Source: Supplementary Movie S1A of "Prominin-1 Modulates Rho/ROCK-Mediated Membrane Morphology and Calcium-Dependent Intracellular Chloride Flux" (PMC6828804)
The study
The authors overexpress Prominin-1 (Prom1), a five-pass transmembrane glycoprotein, in cultured human retinal pigmented epithelium cells (hTERT-RPE1) and examine cell morphology. They also study its possible part in chloride ion movement, in mouse embryonic fibroblasts.

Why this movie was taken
It is one of a pair (S1A and S1B) comparing living cells transfected with a control fluorescent protein or with fluorescently tagged Prom1. The files do not say which is which; from the order of the figure, S1A is probably the control, but this is unsure. The single greyscale channel is fluorescence from the transfected construct: the control is called YFP in one place and GFP in another, and Prom1 is fused to YFP. One field, single panel. Imaging began 24 h after transfection, with one image every 5 min for 2 h (25 frames). The scale bar, printed in the first frame, is 10 µm.

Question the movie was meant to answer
How do the position, outline and surface of a transfected cell change over two hours, and do any changes differ between sides of the cell?

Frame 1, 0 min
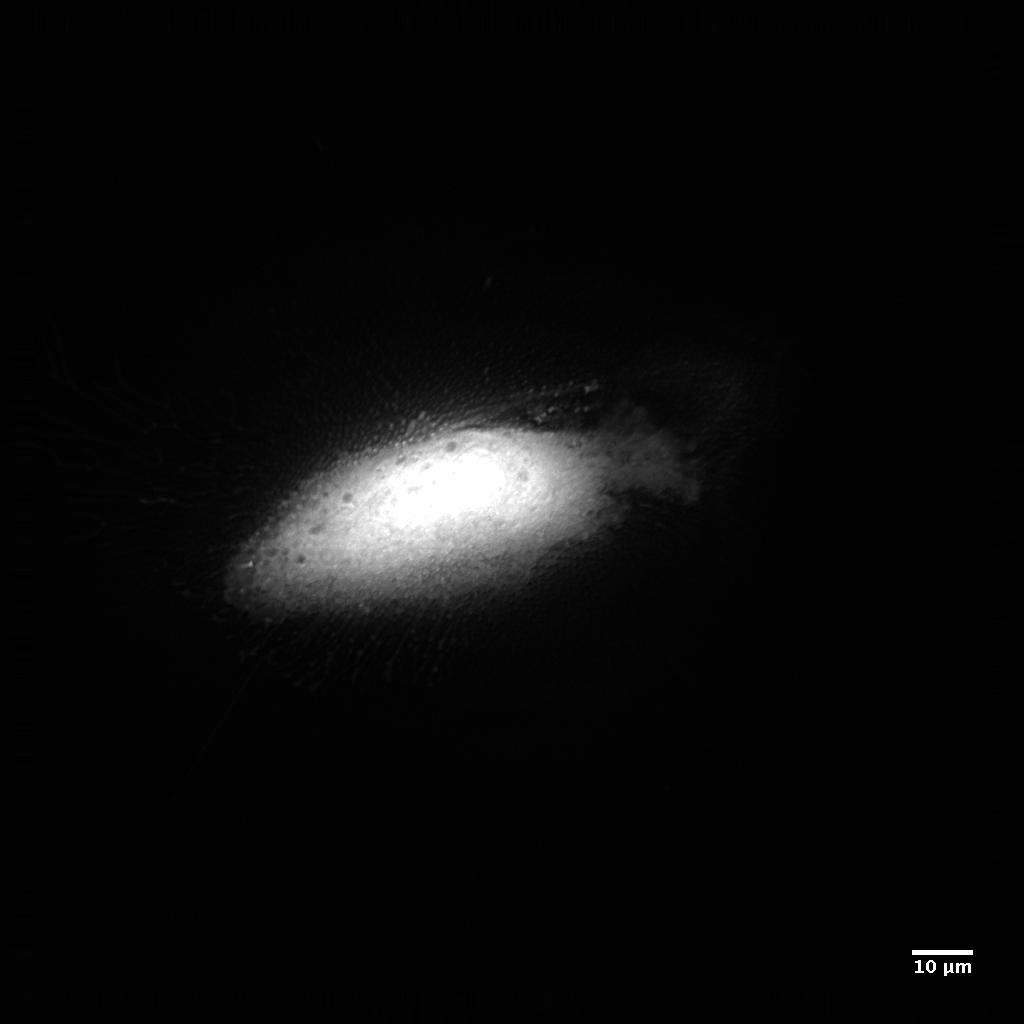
This is a single hTERT-RPE1 cell, a flat, adherent human epithelial cell, about a day after transfection. Such cells typically crawl by polymerising actin to push out a thin lamella at the front, gripping the substrate through integrin adhesions and drawing in the rear by actomyosin contraction; retracting edges can leave membrane threads still anchored to the substrate. Prom1 associates with membrane protrusions in other cells (PMC11405016), so the experiment asks whether extra Prom1 changes how the cell surface and outline behave, compared with a fluorescent protein alone.

The cell is elongated, roughly 80 µm long, and already polarised. The label fills its body and is strongest over the central, probably thickest region around the nucleus, while small round organelles, perhaps vacuoles or lipid droplets, exclude it. This looks like a soluble protein and fits the control, though saturation could hide a membrane pool. One end extends a dimmer, ragged-edged sheet, and a much fainter veil, probably thin lamella, spreads beyond it and beside one flank. The other end tapers smoothly, and faint branched threads spread up to about 35 µm beyond it and along the flank near it. If these are retraction fibres, the tapered end is the likely rear, but one frame cannot prove the direction of travel. Some finer regular texture may come from image processing.

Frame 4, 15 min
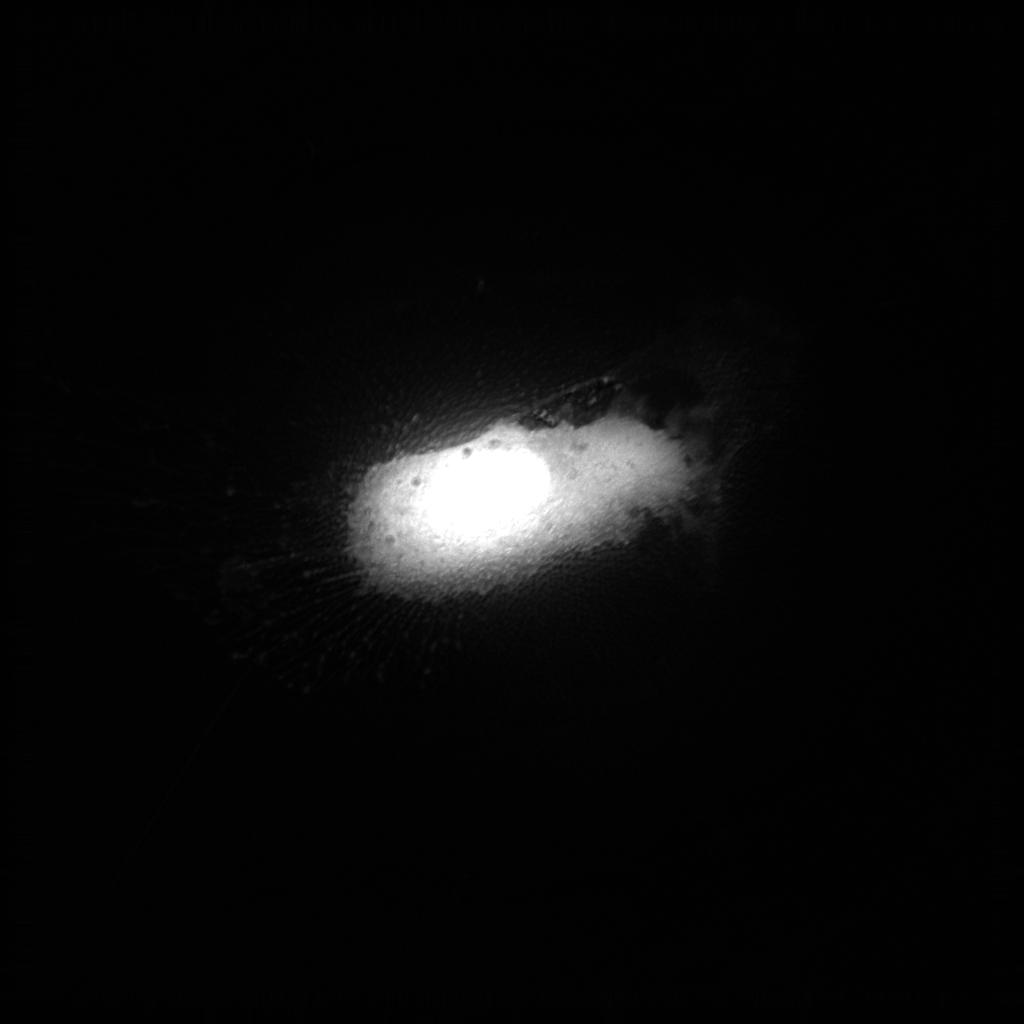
The cell has let go at its tapered end and is pulling it in, which confirms that end as the rear. The rear holds for the first 5 min, then withdraws about 17 µm in the next 10. That pace of roughly 1.7 µm/min suggests adhesions releasing under stored actomyosin tension. Fine threads now fan out from the blunted rear over the ground it has just left, supporting the retraction-fibre reading, and a round patch of membrane about 6 µm across stays behind exactly where the tip had been, probably still stuck down.

The label-filled part of the front keeps its grip: its outer limit hardly moves, but the formerly dim sheet fills with label, so cytoplasm is probably being squeezed forward and thickening it. The central bright region shifts about 6 µm the same way and saturates more, as expected if the shortened cell, now about 58 µm long, is thicker. The faint veil beyond the front meanwhile gains about 4 µm toward its flank. The main event is therefore rear retraction, but this slight frontal advance already argues against contraction of the whole cell, for example from stress or light.

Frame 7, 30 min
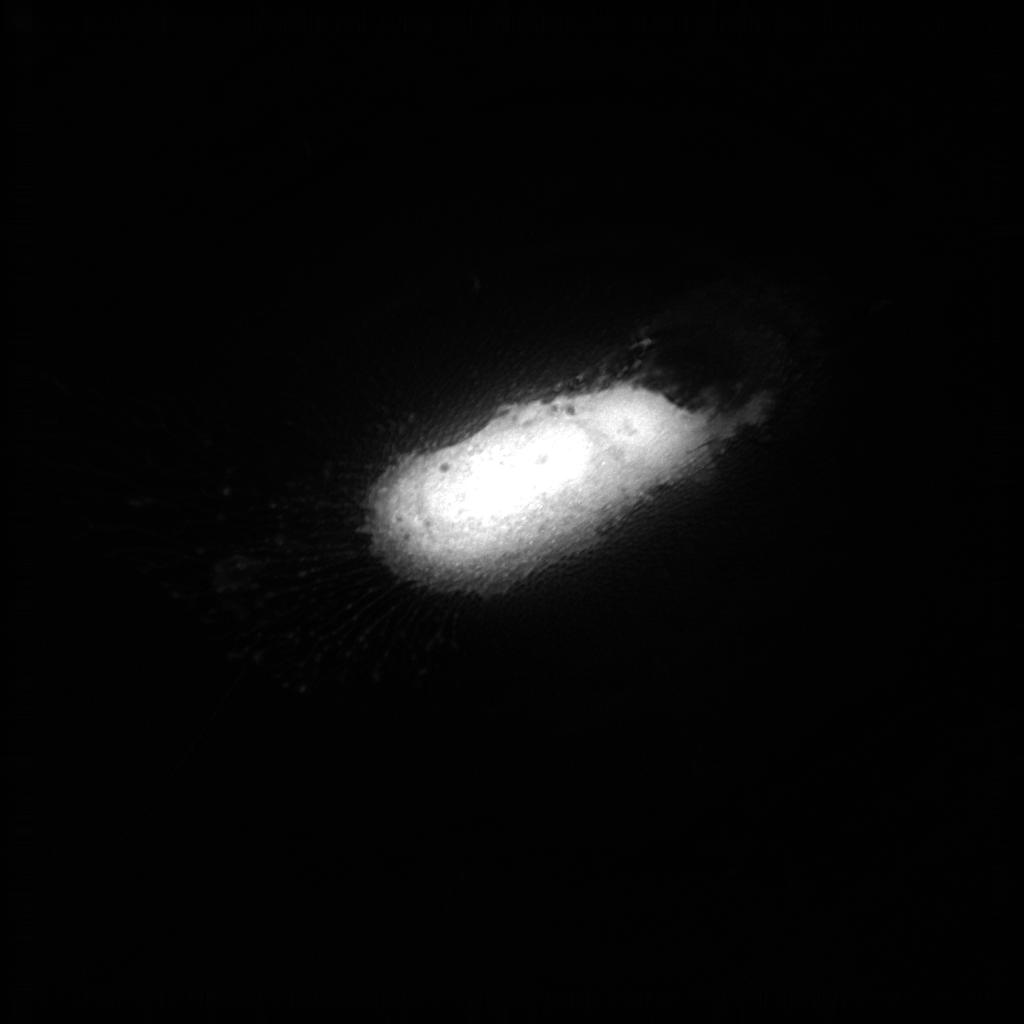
The cell is now translocating as well as shortening: its front reorganises and its contents move forward, which weakens the general-contraction reading. Rear retraction slows to about 3 µm in 15 min, probably because the earlier release spent much of the stored tension. The beaded threads behind it stay in place while the body moves away, as expected of retraction fibres anchored to the substrate.

The two flanks of the front behave differently. On one, the ragged sheet forms a brief bright fold at 20–25 min and is then drawn in, leaving a smoother edge. On the other, a narrow tongue has extended several micrometres by 30 min, and a very faint fan beyond it is probably a thin lamella. The front half brightens and the central bright region moves about 6 µm toward it, so cytoplasm, and probably the nucleus, are following. The long axis swings the same way, suggesting that the cell is steering toward that flank, probably through local actin assembly and adhesion.

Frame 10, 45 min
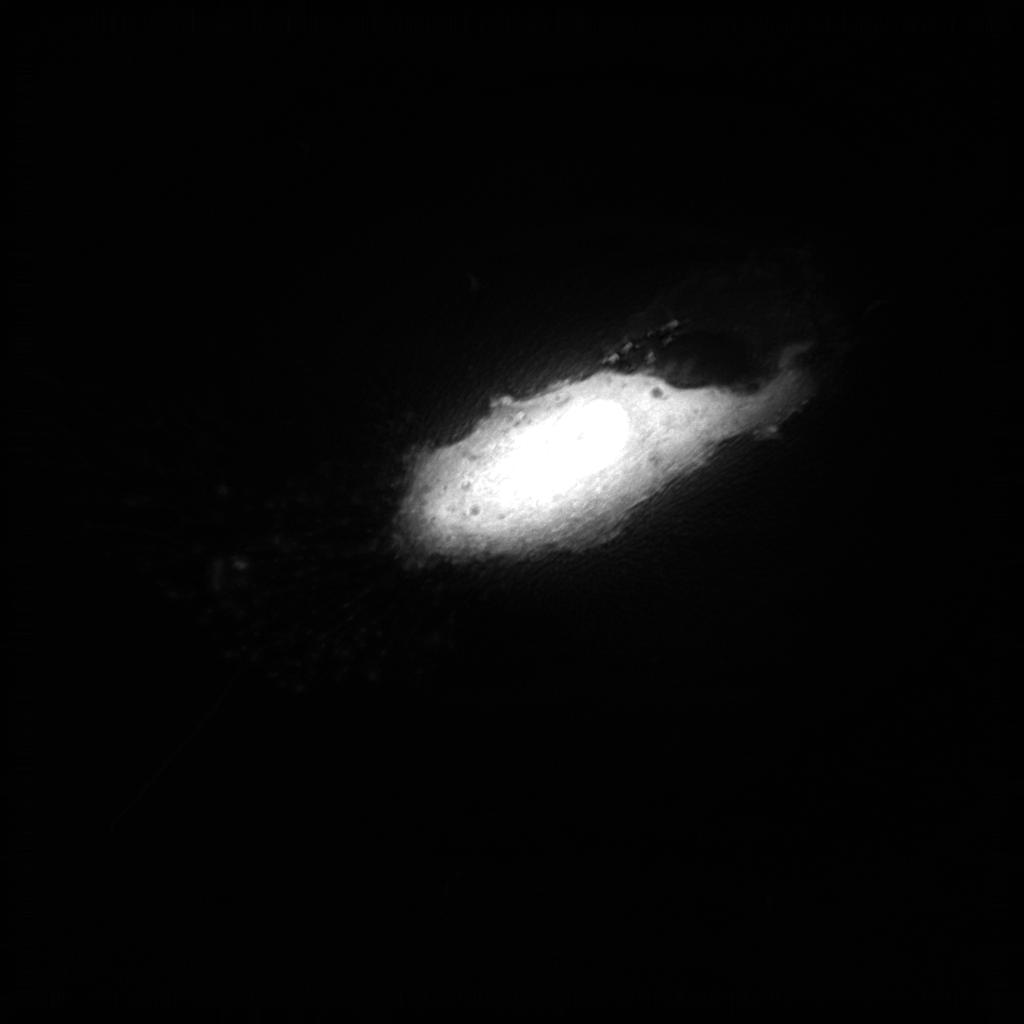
The cell is now crawling as a unit, with the front advancing about 10 µm and the rear withdrawing about 6 µm. It therefore lengthens by several micrometres while it moves, which argues against simple general contraction. The narrow tongue lengthens, then broadens into a filled, tapering protrusion, so cytoplasm is entering behind the advancing edge, probably stabilised by new adhesions. Its tip curls at 45 min, perhaps as a ruffle.

The notch beside it becomes a smooth concave arc, but the faint veil carries on across and beyond it and gains about 6 µm. The arc is therefore probably the border between thick cell body and thin lamella rather than a free edge, perhaps drawn smooth by a contractile actin bundle. The rear moves mainly between 35 and 40 min, drawing into spikes where attachments probably resist, then pauses. Its retraction fibres look fainter at 45 min, but a focus shift could explain that.

The central bright oval, probably over the nucleus, advances about 8 µm. What seems to be one label-excluding vacuole moves steadily about 15 µm forward, passing the oval's front end, so cytoplasmic contents are also being redistributed. Beaded membrane persists outside the notched flank, whereas the opposite flank draws in more evenly.

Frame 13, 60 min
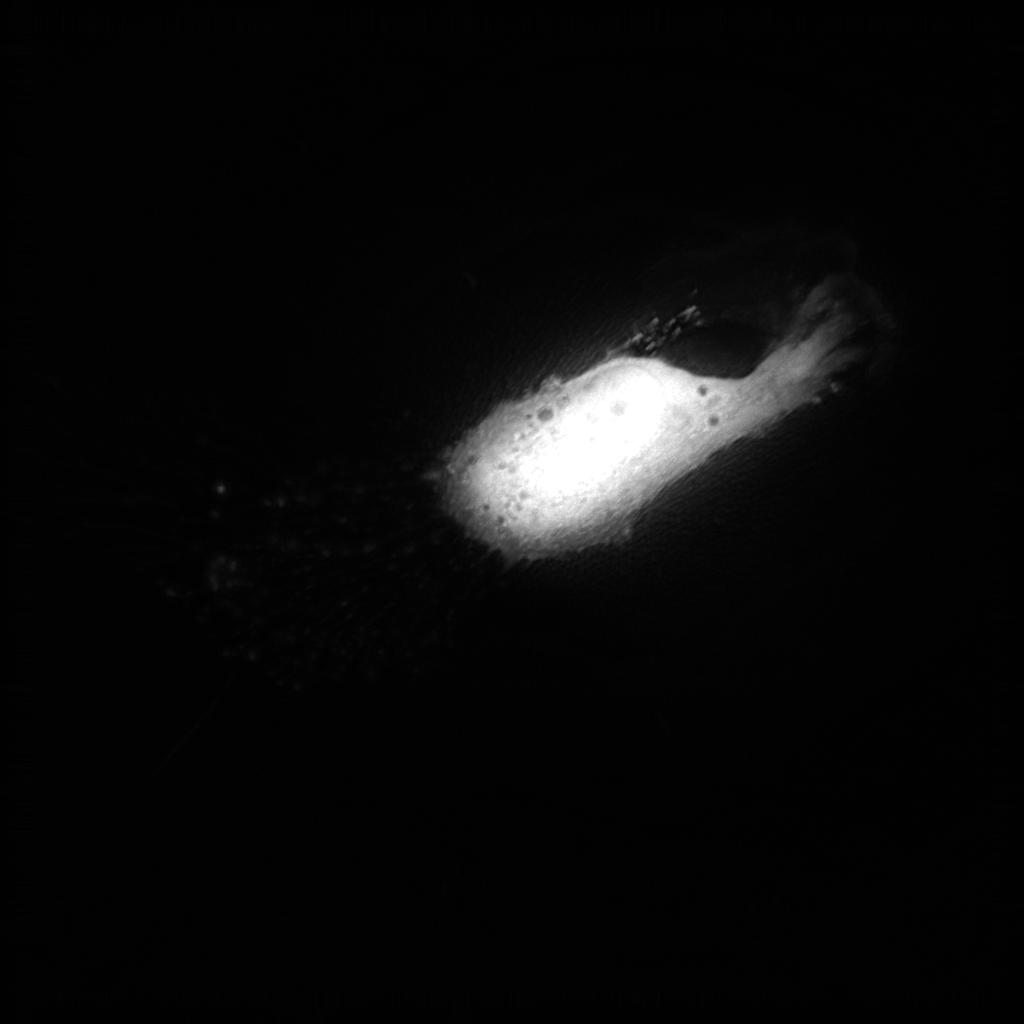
The cell keeps crawling, but its front and rear move in separate steps. The rear withdraws about 8 µm, mostly between 50 and 55 min, and rounds as its corners release. The front makes its largest step toward the notched flank between 55 and 60 min, when label spreads into the thin lamella already ahead of the tip. The protrusion becomes a streaked fan, perhaps ridges along actin bundles, so adhesion and protrusion may alternate with contraction.

The fan of fibres behind the rear shows clearly again at 50 min and then fades, so its earlier dimming was probably focus. The beaded membrane beside the notch instead shifts forward a few micrometres and gathers into a denser cluster, suggesting folds still joined to the cell rather than anchored threads.

The notch deepens, while the faint lamella that spans it gains another 4–5 µm, so the thick body is probably lagging behind a sheet that has already spread. The central oval now shows a rounded boundary and a dim inner spot, perhaps a nucleolus; label inside the nucleus would favour the soluble control, although overlying cytoplasm could mimic this.

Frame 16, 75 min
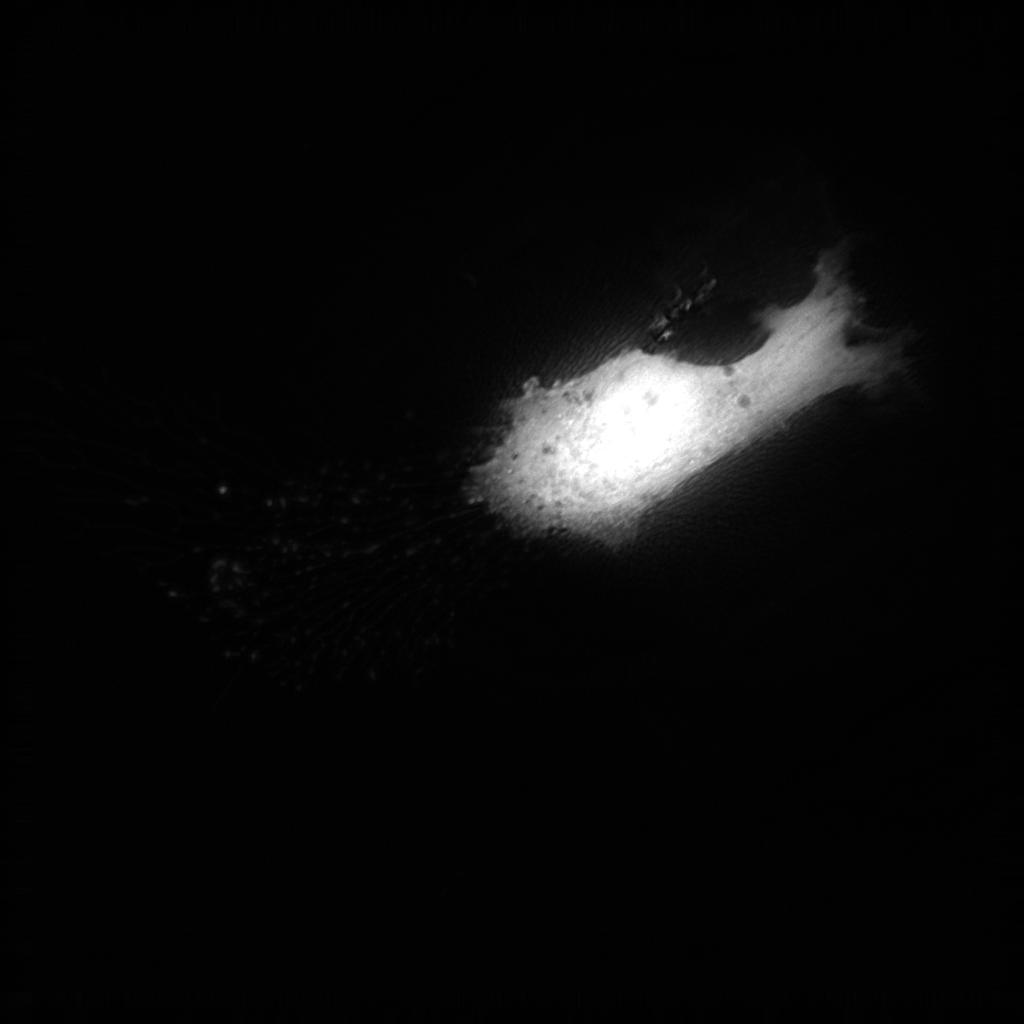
The filled front splits into two protrusions while the thin lamella runs ahead on the notched flank. Label fills the fan into two arms by 70 min, and by 75 min they are thicker, with a notch between them. Probably adhesion and actin assembly persist at each arm while the edge between lags. Both arms advance about 5 µm and the rear withdraws about 5 µm, so the cell is still translocating. The lamella's edge gains about 10 µm, more than either arm, so cytoplasm has not yet settled on one path although the lamella already favours one flank.

The dim spot in the central oval and two vacuoles ahead of it advance together by about 5–6 µm. The spot keeps its place within the oval, which strengthens the nucleus and nucleolus reading; here the contents end up shifted together rather than redistributed.

The rear becomes ragged, and one flank corner stays put as neighbouring edge withdraws, suggesting a lingering adhesion. Beside the frontal notch, the beaded membrane swings more upright as its inner end follows the cell, consistent with attachment there. A small spur enters that notch by 75 min. Fibres behind sharpen again, probably through focus.

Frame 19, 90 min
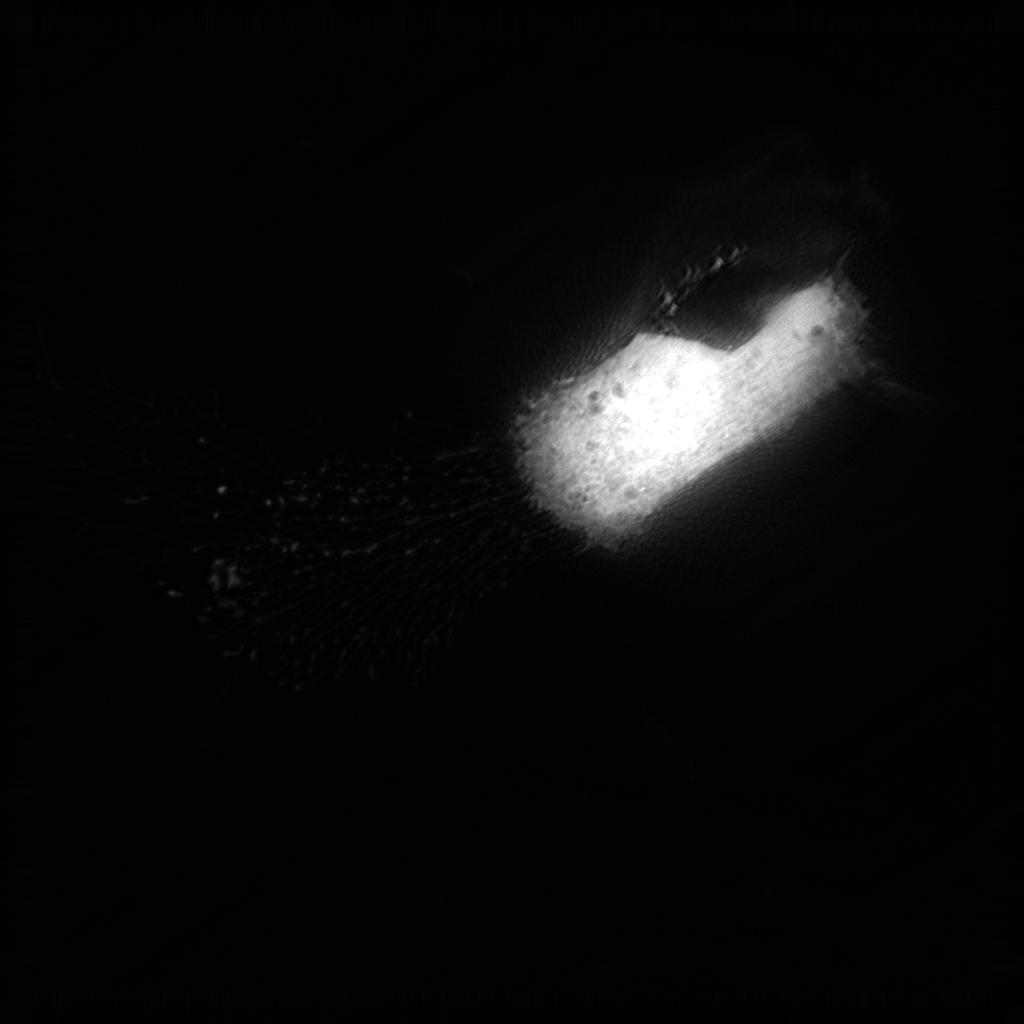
The cell shortens mainly from its rear while its thick front collapses into a blunt edge and its contents keep moving forward. The rear withdraws about 8 µm, mostly by 85 min. The two frontal arms draw back by only 2–4 µm: the gap between them flattens by 85 min, and by 90 min the filled front is blunt, with a thin strand where one arm had been. Contraction probably outpaced adhesion there. The thin lamella on the notched flank does not withdraw: its edge ruffles and gains only 1–3 µm, so the leading edge nearly pauses but keeps its ground.

One vacuole runs about 17 µm frontward by 85 min and then stops; its neighbour moves only about 4 µm, roughly with the nucleus. That difference favours motor-driven transport over bulk flow, and shows that the contents do not all travel together. The oval's boundary and dim spots sharpen at 80–85 min, strengthening the nucleus reading.

The beaded membrane lengthens outward on the notched flank only, lying over the lamella, perhaps as folds on it. At 90 min, refocusing reveals fibres reaching the rear edge.

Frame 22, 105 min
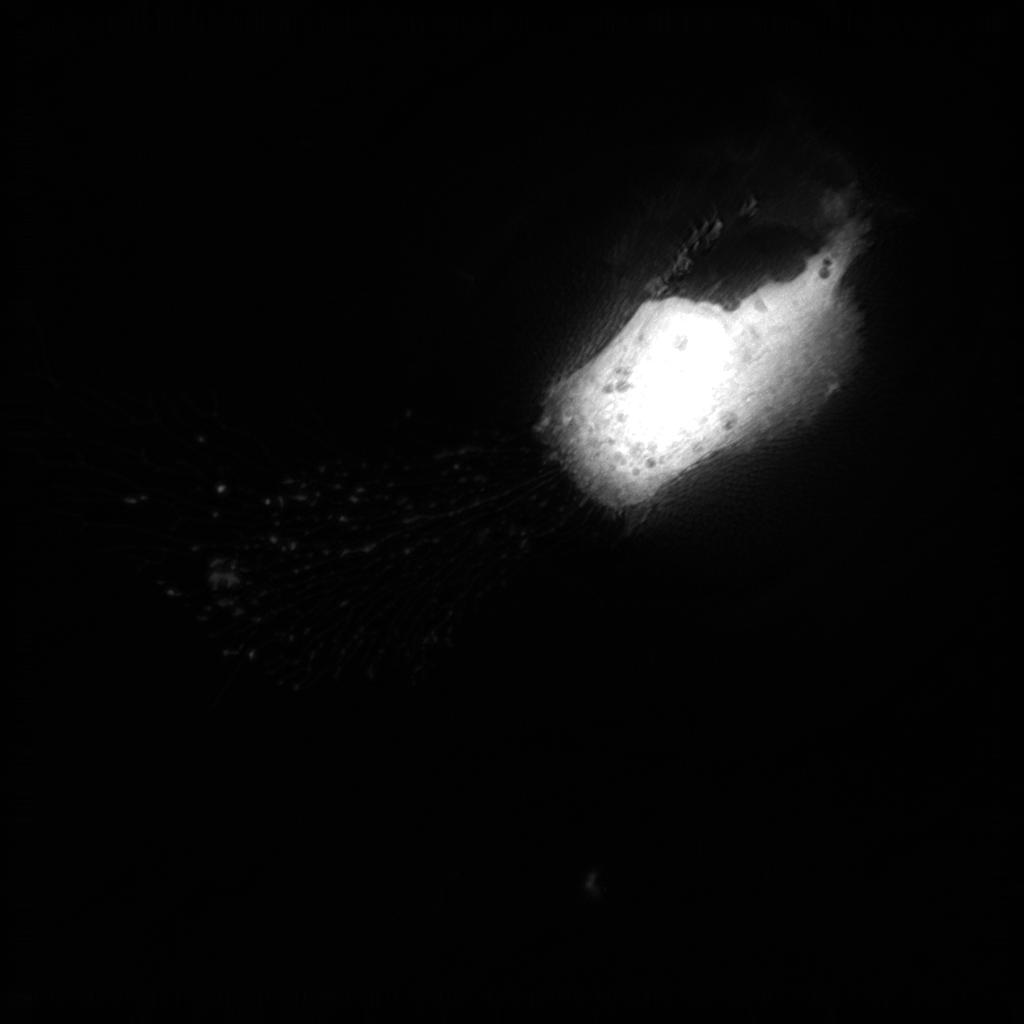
The cell resumes frontal advance and turns toward its notched flank. The lamella's edge there, which had held its ground while the thick front blunted, gains about 7 µm, so the pause affected only the front: body and rear had kept moving. By 100 min label enters one narrow arm at the front corner on that flank. The arm gains roughly 7 µm, extending into the faint lamella, which fits cytoplasm filling a sheet that was already spread. A vacuole pair advances into its base at a similar pace. On the opposite flank the thin frontal strand disappears by 100 min and the corner draws back slightly, so adhesion probably now favours one side.

The probable nucleolus moves about 6 µm, largely sideways toward the notched flank. The notch floor follows with a scalloped edge, suggesting patchy filling of lamella there. The beaded membrane shifts with the body, strengthening its reading as attached folds, while fibres behind stay put, ruling out drift.

The rear's two corners release in turn: the notched-flank one mostly by 100 min, the other mainly afterward, helping the body pivot.

